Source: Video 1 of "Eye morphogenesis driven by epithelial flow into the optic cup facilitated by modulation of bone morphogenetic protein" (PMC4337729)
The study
The authors film living zebrafish embryos to follow how the two-layered optic vesicle, an outgrowth of the forebrain, is transformed into the hemispheric optic cup, and test what BMP signalling does in this process.

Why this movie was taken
It is the control, basic description of the vesicle-to-cup transition. The embryo carries rx2::GFPcaax, a membrane-bound GFP (green) driven by an rx2 promoter active in retinal stem and progenitor cells, so it outlines these cells. The paper calls the two layers of the vesicle lens-facing and lens-averted epithelium. Single panel: one focal plane from a 3D time-lapse made on a confocal/multiphoton microscope, with the embryo anaesthetised in agarose. The view is probably dorsal; the depth of the plane is not stated. Imaging starts at 16.5 hours post fertilisation, with one frame every 15 min (58 frames in the file). No clock or scale bar is visible in the first and last frames.

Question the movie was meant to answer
How do the shape of the eye primordium and the arrangement of cells in its two layers change over time, and where do the cells of each layer end up?

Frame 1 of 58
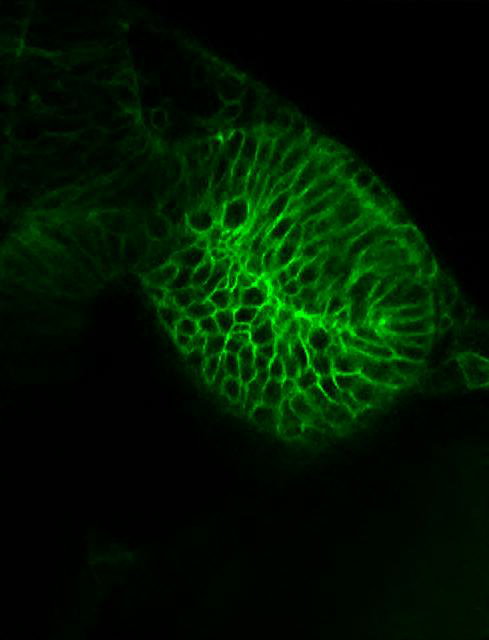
The forebrain has pushed out an optic vesicle, a flattened epithelial sac whose two layers meet apex to apex across a narrow lumen, with their basal sides facing outward. The lens-facing layer lies beneath the surface ectoderm, and the lens-averted layer lies on the opposite side. In the classical account the first bends into neural retina and the second becomes pigment epithelium, but other work in fish shows many lens-averted cells moving over the rims into the retina (PMC6395882). This control movie can show whether the layers merely fold or also exchange cells; the study then asks how BMP signalling affects that.

At 16.5 hours the vesicle is still two-layered and uncupped. rx2::GFPcaax outlines its cells strongly, consistent with retinal progenitor identity, while the adjoining brain is much dimmer. The vesicle's attached end, where the optic stalk joins the brain, is probably anterior (the future nasal side), and its free end posterior (the future temporal side). A bright seam running outward from the stalk side probably marks the apposed apical surfaces, where membranes crowd together around a nearly closed lumen. Cells on the ectoderm side are long and columnar, whereas many on the other side look shorter and polygonal, though an oblique section could exaggerate that difference. At the free end, cells fan around the seam's tip, so the layers are continuous there, providing a possible route between them. No lens or cup cavity is clearly formed yet.

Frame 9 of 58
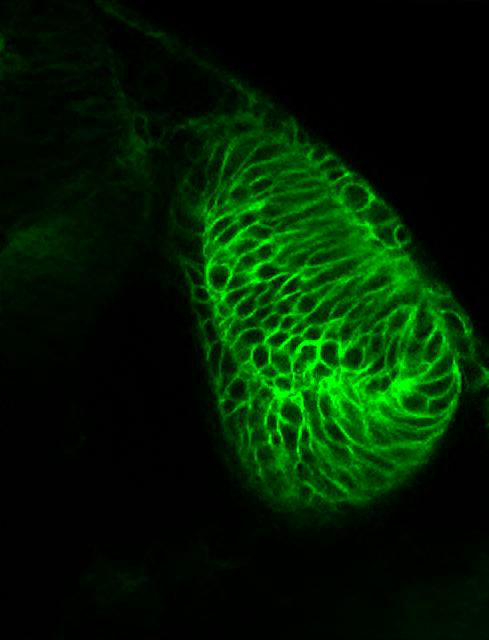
Over about two hours, the vesicle lengthens by roughly a quarter toward its free, temporal end and becomes asymmetric. The lens-facing epithelium now occupies most of the section, with long cells spanning it, while the apposed apical surfaces bend and lie closer to the lens-averted side. Large rounded cells appear repeatedly beside this seam, as expected for progenitors dividing at the apical surface, which supports its earlier identification.

The lens-averted layer is diverging along its length: near the brain it has thinned to a dim strip of small, flattened cells, whereas temporally its cells are elongated and curve around the rim. In other work the whole pigment epithelium comes from a dorso-medial patch of this layer whose cells stretch and flatten (PMC8530511), so the strip is probably future pigment epithelium beside cells beginning to move toward the retina. I cannot follow individual cells around the rim, so tissue rotation or focal drift could contribute.

Basal ends of lens-facing cells begin to converge near the temporal ectoderm, possibly the start of inward bending, though no open cup exists. A thin layer with a few large rounded cells lies between them and the skin, probably the presumptive lens ectoderm. The vesicle's link to the brain is also narrower in this plane.

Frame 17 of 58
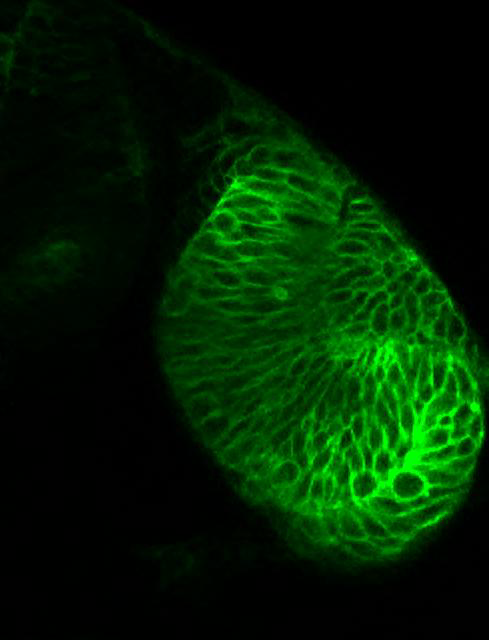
Over these two hours, to about 20.5 hours, the lens placode thickens into the eye as the lens-facing epithelium bends into an early cup. A boundary that becomes clear midway through the interval separates the retina from a wedge of packed cells beneath the skin, probably the placode, in which single cells round up to divide. The placode fills the concavity as it forms, leaving only a small cleft at the nasal edge. Long retinal cells now fan from a broad, convex apical side facing the brain to a short, sharply angled basal face around the wedge. Narrowing basal ends would produce this shape, and basal shrinkage is known from other fish eye studies (PMC5380436), though force is not measured here.

The apical seam, still bordered by large rounded, probably mitotic cells, has shifted toward the temporal rim and tilted. Columnar lens-averted cells now form a smaller temporal cap that curves continuously into the retina, while the flattened strip nearer the brain is barely resolved. This fits cells moving around the rim as the remaining layer spreads thin. The strip may also be fading from view because it is switching off rx2: in other work this reporter starts in all retinal progenitors and is later restricted to those of the neural retina (PMC7215994). Rotation or focal drift could contribute too, since individual cells cannot be followed across the rim.

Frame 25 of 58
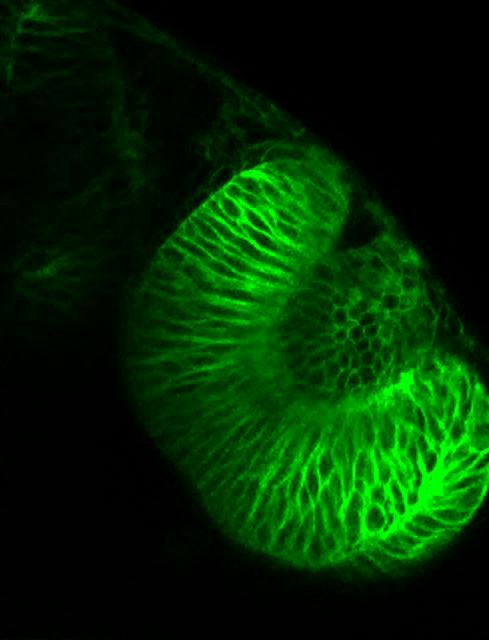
By about 22.5 hours, the retinal epithelium has become an open cup. Its short, angled basal face has rounded into a broad concave one about a third longer, around a mass of polygonal cells, probably the growing lens, in which occasional large round cells are probably dividing. An unlabelled cleft widens between this mass and the nasal rim. Basal constriction alone would not lengthen the basal face, so added cells, lens growth or a deeper-cut section probably contribute.

The rims differ. At the nasal rim, large rounded cells beside the apical surface, probably in mitosis, are followed by tightly aligned columnar cells spanning the full wall, with only a few dim, thin cells arched over the outside of the tip. These may be the last lens-averted cells on this side, or neighbouring mesenchyme. The temporal rim remains plainly two-layered: lens-averted cells form an ordered columnar row along the apical seam and curve around its tip into the retina. This persistent continuity, with a growing retinal arc, fits cells feeding in around the rim, but no cell can be tracked across it here.

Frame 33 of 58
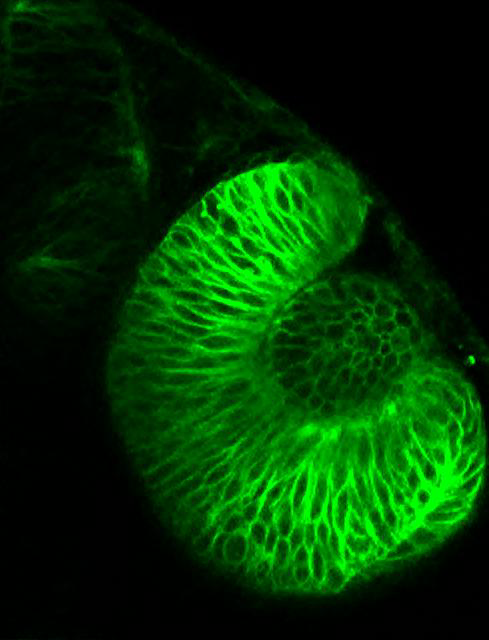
The cup is closing around a lens that is becoming a separate ball. By about 24.5 hours the polygonal lens cells, earlier a ragged mass reaching toward the ectoderm, are packed within a smooth, rounded outline that fits the concave basal face of the retina. This supports their identification as lens. Zebrafish lenses are known to delaminate as solid masses (PMC1183199), which fits here, although faint tissue still bridges parts of the gap to the ectoderm.

At the temporal rim, the lens-averted layer keeps tall cells mainly near the tip, while its trailing part tapers to a thin strip over the retina. Cells at the tip curve around toward the lens. Shrinkage of the columnar row beside a growing retinal arc fits continued flow around the rim, with the cells left behind flattening, but no cell is tracked across it. At the nasal rim the dim arched cells outside the wall have almost disappeared.

Large round cells appear and disappear along the apical surface at both rims and the cup's back, probably dividing progenitors. Proliferation could therefore also enlarge the retina, although in other experiments the cup still forms when division is blocked (PMC5380436).

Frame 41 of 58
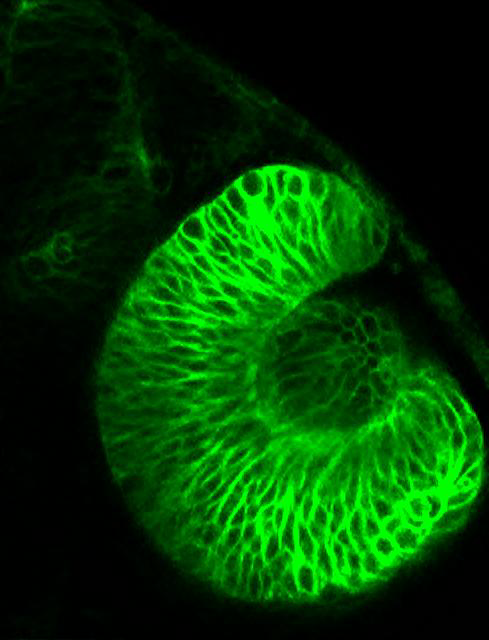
The lens comes free of the surface and begins to organise internally while the cup mostly refines its shape. The unlabelled space that started at the nasal edge now extends across the front of the lens, leaving only a thin sheet of ectoderm over it, close to the 24 to 26 hours reported for lens detachment (PMC1183199). By about 26.5 hours, lens cells facing the retina form long, curved profiles, and compact polygons remain mainly on the side toward the ectoderm and temporal rim. This fits early elongation of primary lens fibres, which in zebrafish start as a solid core, although a shift in focal plane could also cut the same cells lengthwise.

At the temporal rim, the lens-averted layer has dwindled further: the strip trailing over the back of the retina is now barely visible, and elongated cells persist around the tip, curving toward the lens. This fits continuing late flow into the retina alongside flattening of the remaining cells, but dim membranes in a very thin layer could also be missed.

Large round cells now line the apical surface beside this rim and recur at the nasal rim, changing between frames as expected for brief mitoses. Progenitors therefore probably keep dividing while cells still enter around the rim.

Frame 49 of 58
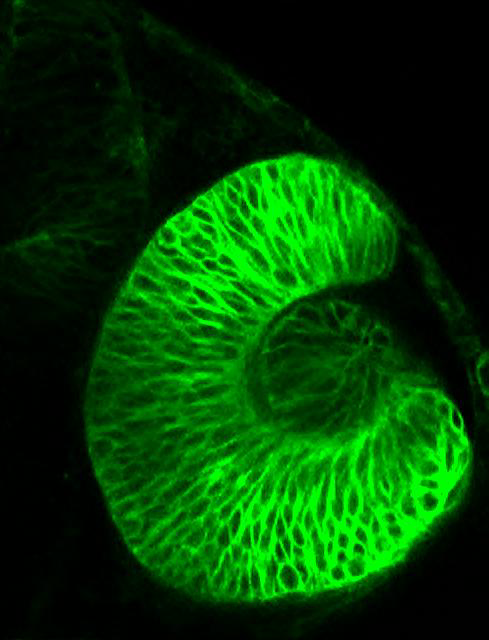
By about 28.5 hours the cup is close to its final arrangement, and change is slow. At the temporal rim, the long lens-averted cells that arched around the tip persist for the first hour or so, then largely give way to a blunt, compact margin with a few short or flattened cells outside it. The apical seam now lies close to the eye's outer edge, as expected if most of this layer has entered the retina and the remainder is thinning over it. In other work, the last cells to cross the rim keep stem-cell properties and build the ciliary margin (PMC10110496); these cells are probably candidates, though none is followed here.

Lens cells now form long arcs converging toward the ectoderm-facing side, where the polygonal patch shrinks gradually, supporting fibre elongation. One large round cell appears there transiently, probably dividing. A dim crescent separating lens from retina becomes clearer, perhaps matrix-filled space or weakly labelled lens edge. Round cells still come and go along the retina's apical surface, so proliferation probably continues.

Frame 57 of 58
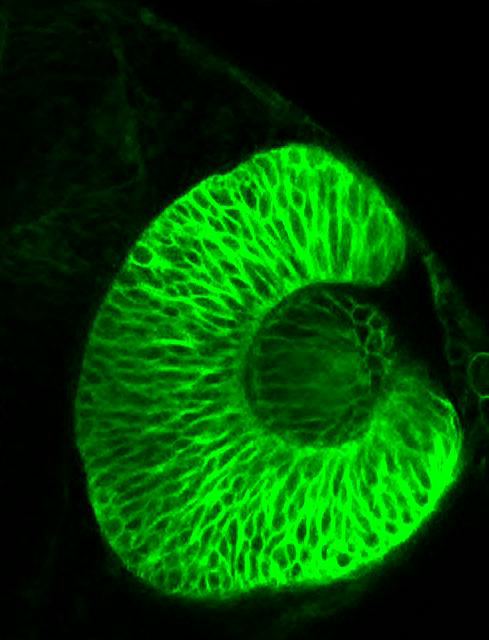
By about 30.5 hours the hemispheric cup is largely in place, and the clearest changes are in the lens. Its cells now run as long, nearly parallel profiles from the retinal side to a narrow band of small polygonal cells facing the ectoderm. This resembles a primary fibre core with an anterior epithelium forming over it, and lens epithelial cells are reported to be discernible by 30 hours (PMC1183199). A large round cell appears briefly in that band midway through the interval, probably dividing.

At the temporal rim, the large rounded cells along the outer edge give way to tightly packed, slender cells that curve toward the lens, and no columnar lens-averted row remains. Most of that layer has therefore probably joined the retina, with any flattened remainder too thin or dim to resolve. The slender cells at the tip could be the last to enter. The two rims now look more alike, both made of narrow, aligned cells, fitting a future ciliary margin, though fate is not shown. Apical rounding continues around the cup, so progenitors are still dividing as the inflow nears its end.

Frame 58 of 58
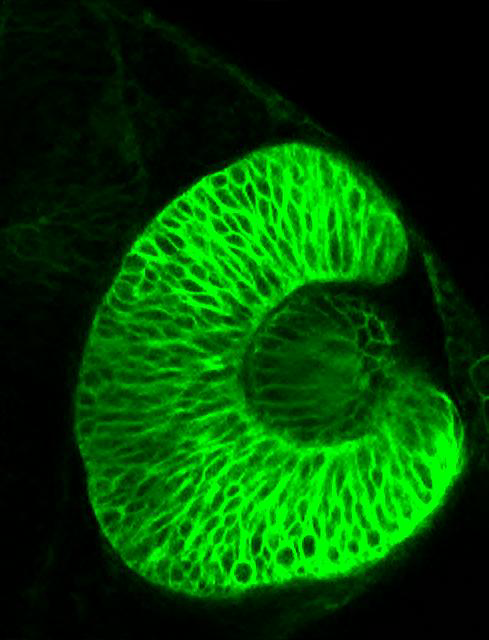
The cup's architecture holds steady over these last 15 minutes, to about 30.75 hours, while its progenitors keep cycling. A large round cell now sits at the apical surface in the temporal half of the cup's back, with more rounded profiles toward the temporal rim, where the previous frame showed mostly narrow cells. In the nasal half, a single round apical cell has been replaced by a small cluster, possibly its daughters, though 15-minute sampling cannot prove that. This turnover fits interkinetic nuclear migration, in which nuclei move to the apical surface, the cells round up and divide, and the daughters lengthen again. A slight focal shift could also bring different cells into view.

The rims, lens fibres and anterior lens cells barely change, so bulk reshaping appears nearly finished. Overall, the movie supports a vesicle whose lens-averted cells largely join the retina, most visibly around the temporal rim, but tracking would be needed to prove each cell's path.

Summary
The optic vesicle, a two-layered forebrain outgrowth, becomes a cup as its lens-facing epithelium bends and its lens-averted epithelium shrinks away, while the eye's outline in this section roughly doubles. At 16.5 hours the two layers meet at a central apical seam and are continuous at the free, temporal end. By 18.5 hours the lens-averted layer is thin and dim near the brain but still tall around the temporal rim. By 20.5 hours lens-facing cells fan onto a short, angled basal face filled by the presumed lens placode. That face lengthens by over a third by 22.5 hours, then changes little. By 24.5 hours the lens is a solid ball, and by 26.5 hours a space separates it from the ectoderm. The columnar lens-averted row dwindles, and by 28.5 to 30.75 hours no such row remains in this section. It has probably passed around the temporal rim into the retina, with a residue flattening into presumptive pigment epithelium. Large round apical cells, probably mitotic, recur throughout, so division probably also enlarges the retina, although fish cups still form when division is blocked (PMC5380436). From about 26.5 hours, lens cells elongate as the cup's reshaping slows.

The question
Partly. The movie shows the shape change clearly: a flattened vesicle (frame 1), a placode-filled angular concavity (frame 17), an open cup (frames 25 and 33) and a nearly finished hemisphere (frames 49 to 58). Lens-facing cells remain columnar and form much of the retina. The lens-averted layer goes from a thick epithelium (frame 1) to a temporal cap continuous with the retina (frames 17 to 33), then is no longer resolved as a columnar layer (frames 49 to 58). This favours flow around the rim over simple folding. No cell is tracked across the rim here, however, and rotation, focal drift, proliferation or dim flattened cells could contribute, so final destinations remain inferred from this movie alone. A nuclear-labelled control from the same study (Video 5) supplies the missing step for some cells: tracked temporal lens-averted cells round the rim and end in the presumptive ciliary margin, some crossing as late as about 26 to 30 hours.

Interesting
1. The two rims differ. The temporal rim stays two-layered well past 24.5 hours, while the nasal rim is a columnar wall by about 22.5 hours with only a few dim arched cells outside it, nearly gone by 24.5 hours. Flow is known over both rims, and the optic stalk joins the nasal side and adds cells there (PMC6395882), so inflow may be earlier or smaller nasally in this plane. Moderate confidence in the difference, low in its cause, since the section may be oblique. Photoconverting nasal and temporal lens-averted patches and tracking them in 3D would test this.

2. rx2::GFPcaax roughly doubles in mean brightness and becomes uneven: at 22.5 hours the back of the cup is about half as bright as the temporal side. Cells near the margin may keep a more active promoter, perhaps anticipating the stem-cell niche, or depth and tissue scattering may dim the back. The reporter is known to become restricted to neural retina (PMC7215994), so future pigment cells may also vanish by losing label as well as by thinning. Low confidence. Ratio imaging against a ubiquitous membrane marker, with rx2 in situ hybridisation, would separate these.

3. Presumed lens cells carry weak membrane signal and elongate mainly from the retina-facing side. The label may reflect leaky or real promoter activity, and the polarity may reflect retinal cues. The elongation pattern is fairly secure, the cue a guess. Lens markers would check identity; early removal of retina would test the cue.

